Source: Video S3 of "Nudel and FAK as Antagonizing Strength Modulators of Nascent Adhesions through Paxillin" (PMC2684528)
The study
The authors use RNA interference and overexpression in cultured mammalian cells to test what the protein Nudel does in cell adhesion and migration, and how it relates to the adhesion proteins paxillin and FAK.

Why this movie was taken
It is the control for a Nudel knockdown experiment. Human epithelial ECV304 cells carry the control RNAi plasmid pTER-Luci-RFP (label "Luci"), which also makes RFP, and overexpress GFP-Rac1CA, a constitutively active form of the small GTPase Rac1. The first frame is the RFP image and the second the GFP image, both there to identify cells that took up the plasmids; cells bright in both are the double transfectants, and neighbours may be untransfected. The remaining frames appear to be transmitted-light images in grey relief, with no fluorescent marker. Single panel, one field of view, one frame every 2 min for 398 min, with the time printed at top left. Scale bar 30 µm.

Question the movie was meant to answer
How do the edges, shape and area of control cells with active Rac1 behave over several hours, compared with the cells around them?

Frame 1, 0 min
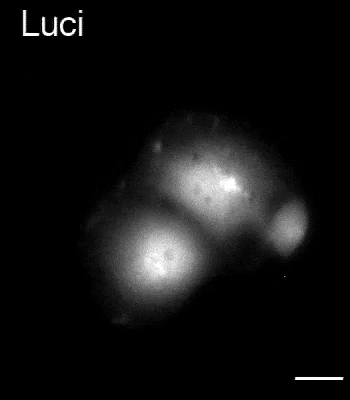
These epithelial ECV304 cells spread by pushing actin-rich lamellipodia outward and anchoring them to the substrate through integrin adhesions containing paxillin and FAK. Rac1 normally switches between GTP-bound and GDP-bound states. When active, it drives Arp2/3-dependent branching of actin through the WAVE complex and promotes new small adhesions beneath the advancing edge. Constitutively active Rac1 stays on, so protrusion should be favoured all around the cell rather than on one side. A protrusion lasts only if adhesions hold it, and Nudel is being tested at that step. The luciferase RNAi plasmid leaves Nudel in place, so this control shows what active Rac1 does with the adhesion machinery intact.

RFP identifies three cells that took up the plasmid: two large neighbours and a smaller, compact oval cell. RFP presumably fills the cytoplasm, so its strength roughly follows cell thickness. Both large cells are bright in the centre and fade into a broad, faint skirt, which suggests a thick perinuclear body within a thin, widely spread lamella, some 70–90 µm across. The intense patch in the upper cell is probably accumulated RFP. The small cell may be less spread. Rac1 expression, untransfected neighbours and edge dynamics cannot be judged from this image.

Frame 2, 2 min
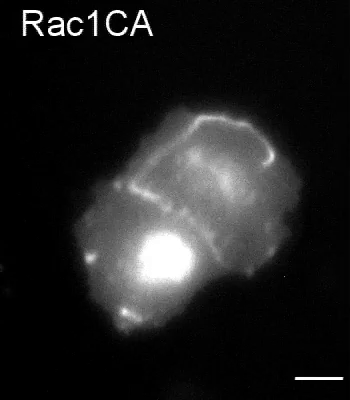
The two large cells are the double transfectants: both express GFP-Rac1CA, the lower one far more strongly, its saturated centre hiding whether Rac1 is in the nucleus or just in thick perinuclear cytoplasm. The small RFP-positive cell shows no matching GFP body, so it probably carries the RNAi plasmid with little or no active Rac1.

Rac1CA is concentrated along the contact between the large cells, in an arc near the upper cell's free border and in short patches at the lower cell's periphery. Rac1 is known to anchor to membranes through its lipid tail, so these lines may be ruffles, folded membrane or cell contacts. Fainter GFP extends beyond much of the arc, so this line is not simply the outermost edge.

GFP also shows thin lamellae better than RFP did: each cell spans roughly 90–105 µm, somewhat more than I estimated. The new pattern comes from switching markers, so it says nothing yet about movement.

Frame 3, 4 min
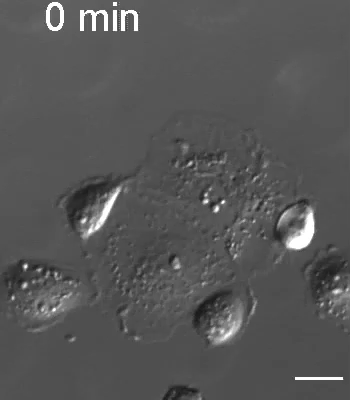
The cells with active Rac1 are extremely flat, as expected if Rac1CA sustains actin-driven spreading and intact adhesions hold it. Both double transfectants show faint margins, scattered granules, probably vesicles and other organelles, and almost no relief at the centre. Their neighbours, with no evident GFP, are compact and steep-sided, roughly 25–45 µm across, and several abut the spread pair. The small RFP-positive cell is one of them: a steep oval about 23 by 31 µm on the upper cell's flank, so carrying the control plasmid is not by itself enough to flatten a cell. The contrast fits a Rac1 effect, but one view cannot show how it arose, and some neighbours may be rounded for other reasons.

The low relief argues against my thick perinuclear body: the lower cell's intense GFP centre more likely reflects Rac1CA accumulating around or in the nucleus, exaggerated by saturation. A folded margin matches the Rac1CA patch at that cell's far end, supporting a ruffle there. The upper cell's arc has no comparable ridge, so its identity stays open.

The movie's clock starts here at 0 min; no movement can be judged yet.

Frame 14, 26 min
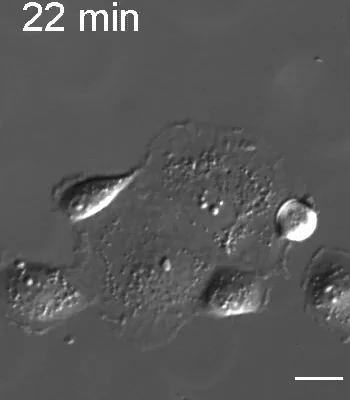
The cells with active Rac1 keep rebuilding their edges without travelling. Ridges form along the upper cell's free margin and by now lie several micrometres inside it, while the lower cell's fold vanishes within 4 min and new pleats appear along the same border. These are probably ruffles: Rac1-driven actin sheets that lift and fold back where adhesion fails locally. Their recurrence near the upper cell's GFP arc makes a ruffle zone there more likely. Meanwhile the outer borders shift only a few micrometres and the central granules hold position, although the lower cell's refractile body drifts about 6 µm outward, so protrusion and retraction nearly balance and adhesion still holds the spread area.

The compact neighbours change more. The one beside the lower cell slides almost 20 µm along its flank and becomes angular, another stretches into a spindle against the pair's border, and the cell at the field's edge extends a thin lamella. The small RFP-positive cell rounds from a steep oval into a sphere about 25 µm across, perhaps entering mitosis, although simple detachment is also possible.

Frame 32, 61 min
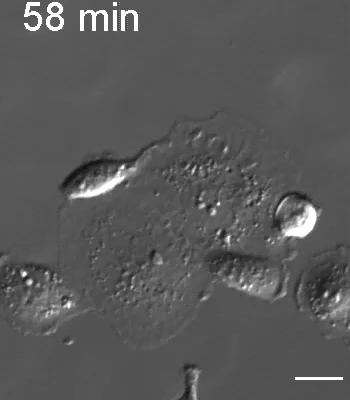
The lower Rac1CA cell is now gaining area on one flank, so my near-balance of protrusion and retraction no longer holds there. Its border between the spindle-shaped and rounder neighbours advances about 10–15 µm, despite a ridge at 40 min on the clock, and flattens into a thin sheet, as expected if new adhesions capture the protrusion. Its refractile body drifts about 6 µm toward that flank, so the contents follow slightly while the far margin stays spread. The upper cell still ruffles and reshapes its free border. Round, vesicle-like bodies behind it may be macropinosomes from closing ruffles, but uptake is not shown.

The neighbours remain compact: the spindle cell shifts roughly 10 µm outward, by migration or pushing, and the angular cell elongates, ruffling at the end facing away from the pair. A narrow process with a widened tip enters below. The sphere stays round and undivided, leaving mitosis possible but unproven.

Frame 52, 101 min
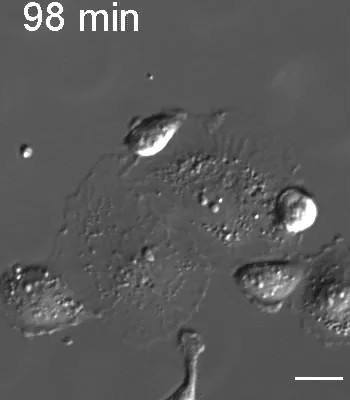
The compact neighbours migrate directionally while the active-Rac1 pair mostly holds its ground, consistent with unpolarised Rac1 activity favouring spreading over travel. The spindle cell travels about 45 µm along the pair's border to the upper cell's free margin, trailing a thin rear process probably left by still-attached adhesions; this favours migration over my "pushing" alternative. The lower Rac1CA cell's edge now spans the vacated stretch, by advance or simple uncovering.

The angular cell draws out a tapered tail, then withdraws it about 15 µm in its last 6 min and rounds up against the edge neighbour. Slow rear stretching followed by quick recoil suggests abrupt adhesion release, with myosin contraction a likely driver. The process below advances 20–25 µm to the lower Rac1CA cell's margin.

The upper cell's central bodies stay put, but the lower cell's refractile body drifts another 5 µm or so outward, about 17 µm since the start, so its contents follow the flank that has been gaining area. The upper cell shows radial ribs, perhaps actin bundles or membrane folds. The sphere remains undivided over an hour after rounding, weakening but not excluding mitosis.

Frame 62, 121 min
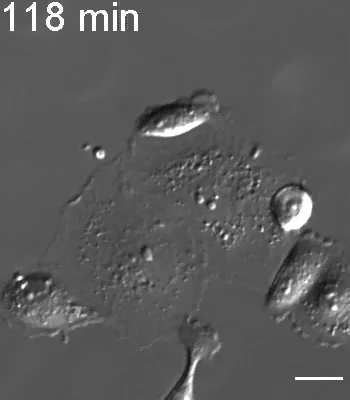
The compact neighbours keep converting edge protrusion into travel, whereas the active-Rac1 pair protrudes and folds with little displacement. The angular neighbour swings away from the pair by about 20 µm and re-extends to roughly 55 µm alongside the edge cell, now ruffling at the end nearest the sphere. A fine fibre trails toward the pair early in this turn, probably the last adhesive remnant of its withdrawn tail. The new front suggests it quickly repolarises after release.

The spindle cell moves nearly 20 µm farther along the upper cell's free margin and opens a broad ruffle at its front. The process below fans out to about 25 µm wide where it meets the lower cell.

Ruffles on the upper Rac1CA cell come and go within minutes, while its granules stay put. The lower cell's free flank straightens and draws in locally by several micrometres, perhaps under tension between anchored points. The sphere remains undivided.

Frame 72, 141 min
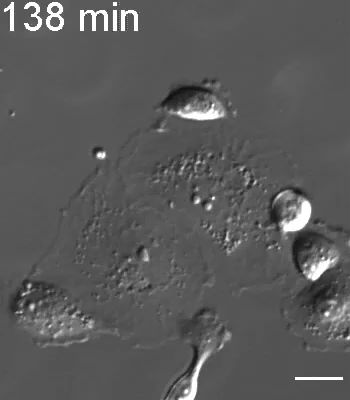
Adhesion release again sets the pace of neighbour movement. The angular cell's tail creeps forward for about 16 min, then snaps in by roughly 20 µm within the next 4 min, halving the cell's length to near 30 µm, while its front stays ruffled beside the sphere. This repeats the earlier stretch-and-recoil cycle, so a myosin-loaded rear that yields abruptly remains likely. The edge cell's thin lamella now lies exposed where that tail was.

The spindle cell advances another 15 µm and shortens, leaving a small remnant behind. The cell below brings its thicker body into view behind an anchored fan, suggesting the front holds while the rear is pulled up.

In the active-Rac1 pair, a thin margin, probably the upper cell's, advances about 10 µm into the gap facing the edge cell, while a fold near the cells' junction rises and flattens. Radial ribs persist and granules barely shift. The sphere, still undivided after almost two hours, now fits ordinary mitosis poorly; mitotic arrest or detachment is likelier.

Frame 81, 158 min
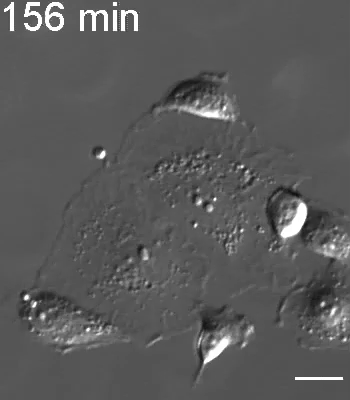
The neighbour below the lower Rac1CA cell completes the step its anchored fan had set up. Its body moves roughly 30 µm toward the fan over this interval, and the long neck shortens until only a thin tail trails. The front holds and spreads sideways by about 10–15 µm, so its adhesions probably bear the pull of actomyosin contraction while rear ones yield. Unlike the angular cell's snap, this advance is fairly steady.

The angular cell re-extends past the sphere toward the field's edge and separates from the edge cell, which ruffles in its place. The sphere loses its roundness, becoming tapered with fine processes on its surface. It may be re-adhering or deformed by the passing cell; no division is visible. The spindle cell broadens and ruffles at its front.

Ridges run along the upper Rac1CA cell's free border, then flatten into a smoother contour. The pair's granules and overall span barely change, so renewed protrusion still maintains area without producing travel.

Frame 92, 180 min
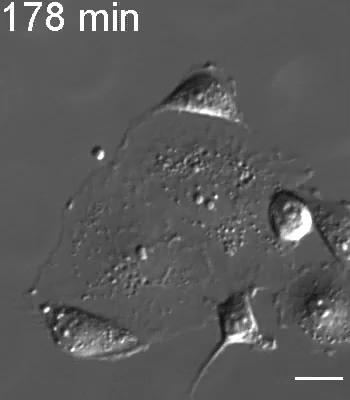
The neighbour below the lower Rac1CA cell keeps advancing, but its rear has not let go. Its body moves about 15–20 µm toward the gap beside the edge cell while its tail draws out to nearly 40 µm or more, so rear adhesions probably lag behind front traction. The broad fan meanwhile narrows into a four-cornered body with concave sides and small ruffling tips. That suggests tension between a few anchored points, and means its earlier step was not complete.

The compact cell at the lower Rac1CA cell's far corner barely shifts for about 14 min, then its rear moves in by roughly 10 µm over the last 8 min, leaving small remnants at the pair's edge. The angular cell slides mostly out of view, and its trailing flank becomes taut and straight. The former spindle cell stalls, ruffling away from the pair. The sphere remains undivided.

The active-Rac1 pair folds and smooths its borders while its granules stay put, and the upper cell's margin creeps about 5 µm outward beside the spindle cell. Such small gains have added up: the joint outline now covers roughly 16,000–17,000 µm², against about 13,000 µm² at the start, allowing for parts hidden under neighbours. Persistent Rac1 activity is thus accompanied by slow net spreading, whereas the neighbours turn protrusion into migration.

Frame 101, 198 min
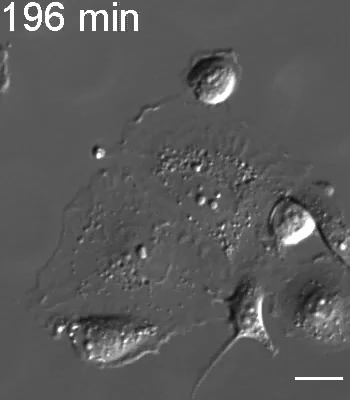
The former spindle cell gives up its spread shape along the upper Rac1CA cell's free border. It first draws in the corner lying along the pair, mostly within 10 min, then loses the opposite corner, going from about 55 µm long to a body near 30 µm across that still ruffles on its outer side. Stepwise adhesion loss under cortical contraction probably explains this. Early mitotic rounding is possible, but the persistent ruffle and uneven release do not establish it.

The exposed upper-cell margin stays spread, raising a ruffle where the neighbour withdrew, while its granules hold position. The neighbour did not therefore have to hold that margin out.

Elsewhere, the corner cell shifts about 12 µm along the pair's border behind a widening, ruffling lamella. The four-cornered cell withdraws its tip beside the edge cell and forms short spiky protrusions toward the lower Rac1CA cell; its long tail remains attached. The original sphere is still undivided.

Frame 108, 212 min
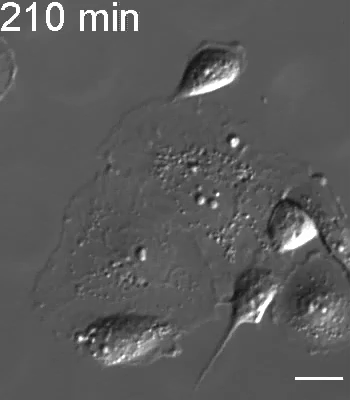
The upper Rac1CA cell now spreads into the free space around its margin. The ruffle left where its neighbour withdrew flattens within about 8 min into a thin sheet, which advances some 10–15 µm and smooths the notch between the pair. New adhesions probably capture the sheet while the granules stay put, so this is again added area rather than travel. A round body that had drifted in from the medium around clock 100 and settled outside that border begins moving once the sheet reaches it, then crosses the cell's field at up to 14 µm/min. In spreading fibroblasts and melanoma cells, lamellipodial actin flows at about 0.5–7 µm/min [PMC2535565], so it is probably loose material on or above the surface; uptake is not shown.

The former spindle cell turns teardrop-shaped, tapering toward the pair and ruffling on its far side, so it has repolarised and mitotic rounding now looks unlikely. The corner cell pulls in its rear by about 10 µm, and its broad lamella shrinks to a small ruffle. The four-cornered cell loses one corner in steps, about 20 µm in all, yet its long tail still holds. The original sphere remains undivided.

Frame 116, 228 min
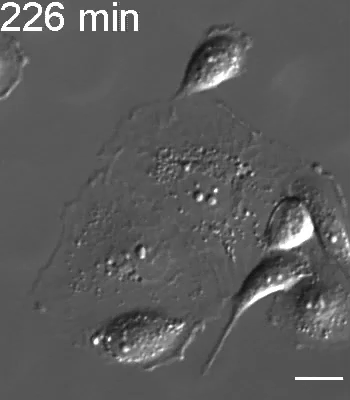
The four-cornered neighbour turns toward the gap beside the original sphere, as adhesions on its other sides finally yield. Its outer corner collapses within 2 min, then the cell becomes a crescent whose front advances about 20 µm over the next 14 min to the edge cell's lamella, though whether it overlaps or displaces that lamella is unclear. Its tail tip slides in by roughly 10 µm without snapping, so rear adhesions are probably weakening gradually.

The former spindle cell pushes its ruffling front about 10 µm outward while its tapered rear stays at the pair's border. The corner cell draws in its rear by about 10 µm and rebuilds a broad ruffling lamella ahead.

The upper Rac1CA cell folds and flattens its margin within minutes while its granules hold position. The round body moves about 10 µm/min to the cell's far border and is then lost from view, favouring loose material over uptake.

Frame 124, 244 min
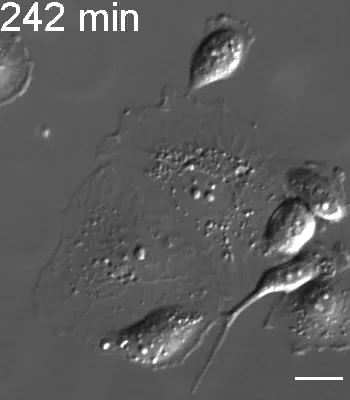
Several neighbours now release or reposition their rears, the angular cell most abruptly. Its taut flank beside the sphere holds until clock 238, then recoils within 4 min, drawing the body into a compact mass near its thin front. Gradual loading followed by quick adhesion failure remains the likeliest cause, now in a third cycle.

The crescent cell straightens as its front moves about 12 µm onto or under the edge cell's lamella and its middle thins into a long neck. Its tail tip moves about 10 µm outward, so this tail is not simply a passive tether losing its grip, as I suggested; it may be actively protruding. The corner cell's lamella reaches that neck as its rear draws in, while the former spindle cell pulls in its taper by about 10 µm.

The upper Rac1CA cell pushes a scalloped sheet several micrometres outward, reopening a notch with its partner. The pair's granules stay put: active Rac1 remodels edges without moving either cell.

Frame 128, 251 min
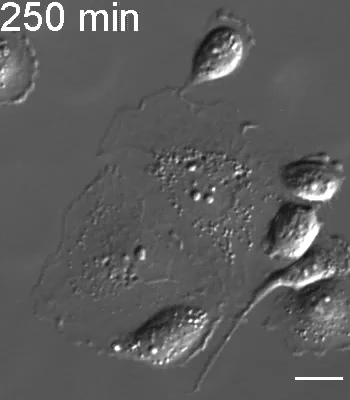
The angular cell follows its recoil with a step forward: its thick body moves about 12–15 µm into the thin front over 8 min, and parallel ruffles pile up at the leading edge. Rear release probably let actomyosin contraction pull the body up to adhesions already holding that front. By the end, it has pulled away from the original sphere.

The sphere, still undivided, turns from a smooth oval into a rough-surfaced, cornered body with small processes, which favours re-adhesion over arrested mitosis, though its departing neighbour may also have deformed it. The crescent cell's body advances roughly 10 µm and its front widens over the edge cell's region, while its tail tip now stays fixed and the neck lengthens. The corner cell draws in its rear by about 7 µm, but its lamella backs off slightly from that neck.

The upper Rac1CA cell smooths its scallops and then briefly refolds, its sheet meeting the former spindle cell's taper. The pair's granules hold position.

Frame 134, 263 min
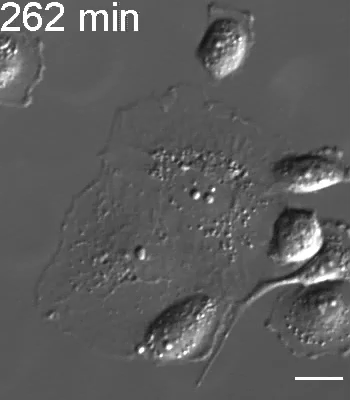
The former spindle cell finally breaks its link to the active-Rac1 pair. Its tapered rear thins against the upper Rac1CA cell's border, then recoils around clock 254–258, drawing in by about 25 µm in all. The body moves only a few micrometres outward and the front widens into a square lamella, so anchored front adhesions probably outlasted the rear ones. The upper Rac1CA margin stays spread after this release, refolding locally as the notch with its partner narrows.

The angular cell flattens its piled ruffles and lengthens again toward the field's edge, leaving a faint process toward the pair, probably the start of another tail. The crescent cell's body moves about 12 µm and its neck lengthens, while its tail tip slides in slightly.

The corner cell shifts its rear by roughly 14 µm and its lamella returns to that neck, reversing its retreat. The original sphere becomes compact again, keeping blunt corners without spreading further, so re-adhesion is at best partial.

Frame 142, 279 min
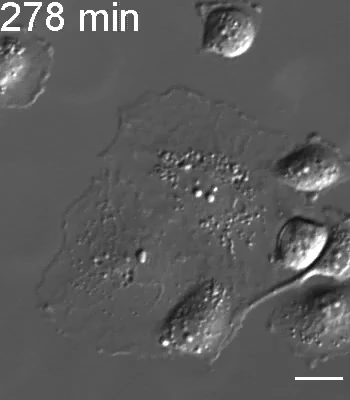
The angular cell loses its elongated form rather than drawing out another tail, which corrects my last note. Its outer end withdraws from the field's edge over about 10 min, and ruffles shift to its flank, with a short process toward the original sphere. It has probably lost a single dominant front for now.

The crescent cell's tail tip slides in by about 15 µm, mostly between clock 264 and 272, then holds beside the corner cell. This stop-and-go suggests adhesions yield and re-engage under tension. The corner cell's rear also advances about 15 µm as its body broadens against that tail. The released former spindle cell draws its rear in by roughly 13 µm and rounds behind a persistent front.

The original sphere pulls back several micrometres, leaving a remnant and a curved rim facing the pair, perhaps a lifted membrane fold.

The upper Rac1CA cell raises a ruffle, flattens it within minutes and smooths its margin. Its granules barely shift, so its edge again remodels without travel.

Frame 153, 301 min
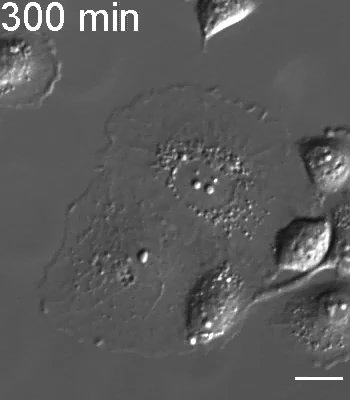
The angular cell settles on a new direction, away from the pair. Its taper toward the upper Rac1CA cell withdraws by about 15 µm, mostly in the 4 min to clock 286, then its body moves roughly 10 µm toward the field's edge, trailing a thin process that is probably a retraction fibre. Quick rear release before slower body movement again suggests adhesion yielding to contractile tension.

The former spindle cell moves some 15 µm farther outward and draws its rounded rear into a new point, so rear adhesions are probably resisting again. The corner cell's rear advances about 15 µm as the crescent cell's tail slips inward beside it. The original sphere flattens its curved rim, becomes more angular and extends a short process, supporting limited re-adhesion.

The upper Rac1CA cell folds its margin, then spreads several micrometres beside the notch. Its granules gather into a clearer ring with a faint rim inside, perhaps outlining the nucleus, and the refractile bodies within move about 6 µm toward the free margin. The cell's contents are therefore following the front that has been gaining area, although its outline barely moves in this interval.

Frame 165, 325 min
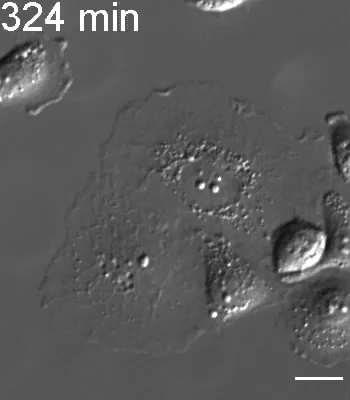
The corner cell and crescent cell lose their contact, and the corner cell then respreads into the space this opens. The crescent cell's tail slides in by about 20 µm by clock 312, leaving only a faint fibre, then creeps several micrometres more, so its adhesions probably yield progressively under contraction. The corner cell shifts its rear by roughly 20 µm and turns from a steep oval into a flatter triangle with a thin margin facing the gap, suggesting that new adhesions are converting its protrusion into spread area.

The former spindle cell's rear point blunts and splits into fine fibres, largely holding until clock 316, then recoils by 10–12 µm within 4 min, consistent with the resistance inferred earlier. The angular cell moves about 17 µm farther away. The original sphere loses its short process and sharp upper tip, so the re-adhesion I inferred has not lasted.

The upper Rac1CA cell remains spread, with small ruffles where the angular cell left. Its granule ring persists around refractile bodies, making a nuclear outline more likely, while the pair barely travels.

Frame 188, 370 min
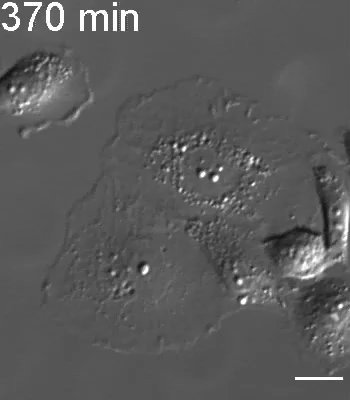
The corner cell flattens beside the active-Rac1 pair until it almost matches their low relief. Its steep triangle becomes a thin, granular wedge as its lower rear draws in by about 15–20 µm, so new adhesions probably now bear tension along a broad front. A neighbour with no evident Rac1CA can thus also spread; what sets the pair apart is how long they stay spread.

The compact cell beside it, the original RFP-positive sphere, extends a short process toward the pair from about clock 348. Between 362 and 370 its upper border drops into a taut line, reviving the case for re-adhesion. The crescent cell, its withdrawn tail tucked under the compact cell, pushes its front about 17 µm into space the angular cell vacates as it leaves view, and the former spindle cell exits too.

The upper Rac1CA cell ruffles and spreads slightly toward that space. The refractile bodies inside its granule ring, perhaps nucleoli, and the lower cell's refractile body drift about 5–7 µm apart each way. Since clock 210 the upper cell's bodies have moved about 17 µm toward its free margin, so the contents slowly shift even though neither cell leaves its place.

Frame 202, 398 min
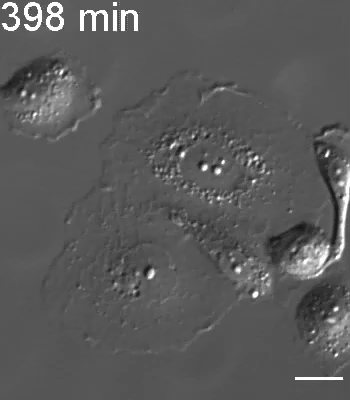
The neighbours keep exchanging adhesion for movement, while the active-Rac1 pair ends over six hours of imaging more broadly spread than it began. The crescent cell advances its ruffling front by about 15–20 µm past the upper Rac1CA cell while its rear stays wrapped against the compact cell, so its middle thins into a neck, probably under tension between two anchored ends. The compact cell loses its taut upper border within 4 min and rounds again, keeping only a blunt corner toward the pair, so the re-adhesion I revived did not last.

The corner cell stays low but draws in its outer end by about 10 µm and extends its opposite tip a similar distance between the pair. The thick cell below it also rounds up, opening a gap. The neighbour at the field's edge moves its body about 7 µm toward the pair.

The upper Rac1CA cell raises a long fold, and a shallow notch reopens beside its partner. A faint oval rim around the lower cell's refractile body suggests a nucleolus within its nucleus. The pair's joint outline now covers roughly 18,000–20,000 µm², about 40–50% more than at the start, while its centre has shifted only a few micrometres. The probable nuclei have moved apart, from about 43 to 77 µm. Sustained Rac1 activity with Nudel present thus accompanies slow outward growth and restless edges, with little net travel.

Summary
Rac1CA stays GTP-bound, so it should keep driving branched actin at cell edges, while Nudel and the adhesion machinery remain available to anchor the protrusions. Two touching ECV304 cells expressing it were already about 90–105 µm across and very flat when imaging began. Their margins repeatedly folded and flattened within minutes, yet they gained ground: the lower cell's flank early (by clock 58), the upper cell's free margin by 25–30 µm over the movie. Their joint outline grew from roughly 13,000 to 18,000–20,000 µm² while its centre shifted only a few micrometres. Their probable nuclei moved apart, from about 43 to 77 µm.

Neighbours without evident GFP-Rac1CA were mostly compact and mobile. The spindle cell moved along the pair's border until 138 min, then broke away around 254–258 min. The angular cell's rear stretched and snapped in by 98, 138 and 242 min, probably as adhesions yielded to contraction. The corner cell moved about 115 µm along the lower cell's border and flattened by 370 min. The small RFP-positive cell without evident Rac1CA rounded up, never visibly divided and re-adhered only transiently.

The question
The movie answers partly. Control cells with active Rac1 keep a broad, flat shape and enlarge their joint area by about 40–50%, while their edges continually ruffle and refold (22, 58, 210 and 398 min). They spread outward without moving away as a unit. Most neighbours are smaller and steeper, and change shape, elongate, recoil and migrate (98, 138, 196 and 262 min). The first two frames identify the double transfectants, and show that the compact sphere carries the control plasmid without evident Rac1CA.

Area comes from hand-drawn outlines with some margins hidden under neighbours, only two such cells are shown, and both were already spread at the start, so the movie does not show Rac1CA causing the spreading. The corner cell's flattening at 370 min shows that low relief is not exclusive to them. Nudel's role requires the knockdown movie: there the two Rac1CA cells start far smaller, about 25–45 µm, but their displayed GFP is also dimmer.

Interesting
1. The upper Rac1CA cell's granules, uneven at 196 min, form a clear ring around a probable nucleus by 300 min, and that nucleus moves about 20 µm toward the free margin between 210 and 398 min. This could reflect inward organelle transport, or nuclear repositioning behind an advancing edge. The movement is clear, its cause is not. Labelling lysosomes, microtubules and DNA, then inhibiting dynein, would separate these.

2. The corner cell flattens and lies wedged between the Rac1CA cells at 370–398 min. It may be responding to contact, or crawling over or under them. I am fairly sure of the flattening, unsure of the mechanism. Confocal z-stacks with differently labelled membranes would show layering; pairing neighbours with Rac1CA or control cells would test contact dependence.

3. Several neighbours hold a stretched rear, then retract it by 10–25 µm within minutes, whereas the Rac1CA pair shows no comparable recoil. Sustained Rac1 may lower contractility or prevent formation of a single rear. The recoil is clear; this explanation is a guess. Traction-force microscopy with labelled paxillin and myosin, plus mild ROCK inhibition, would test it.

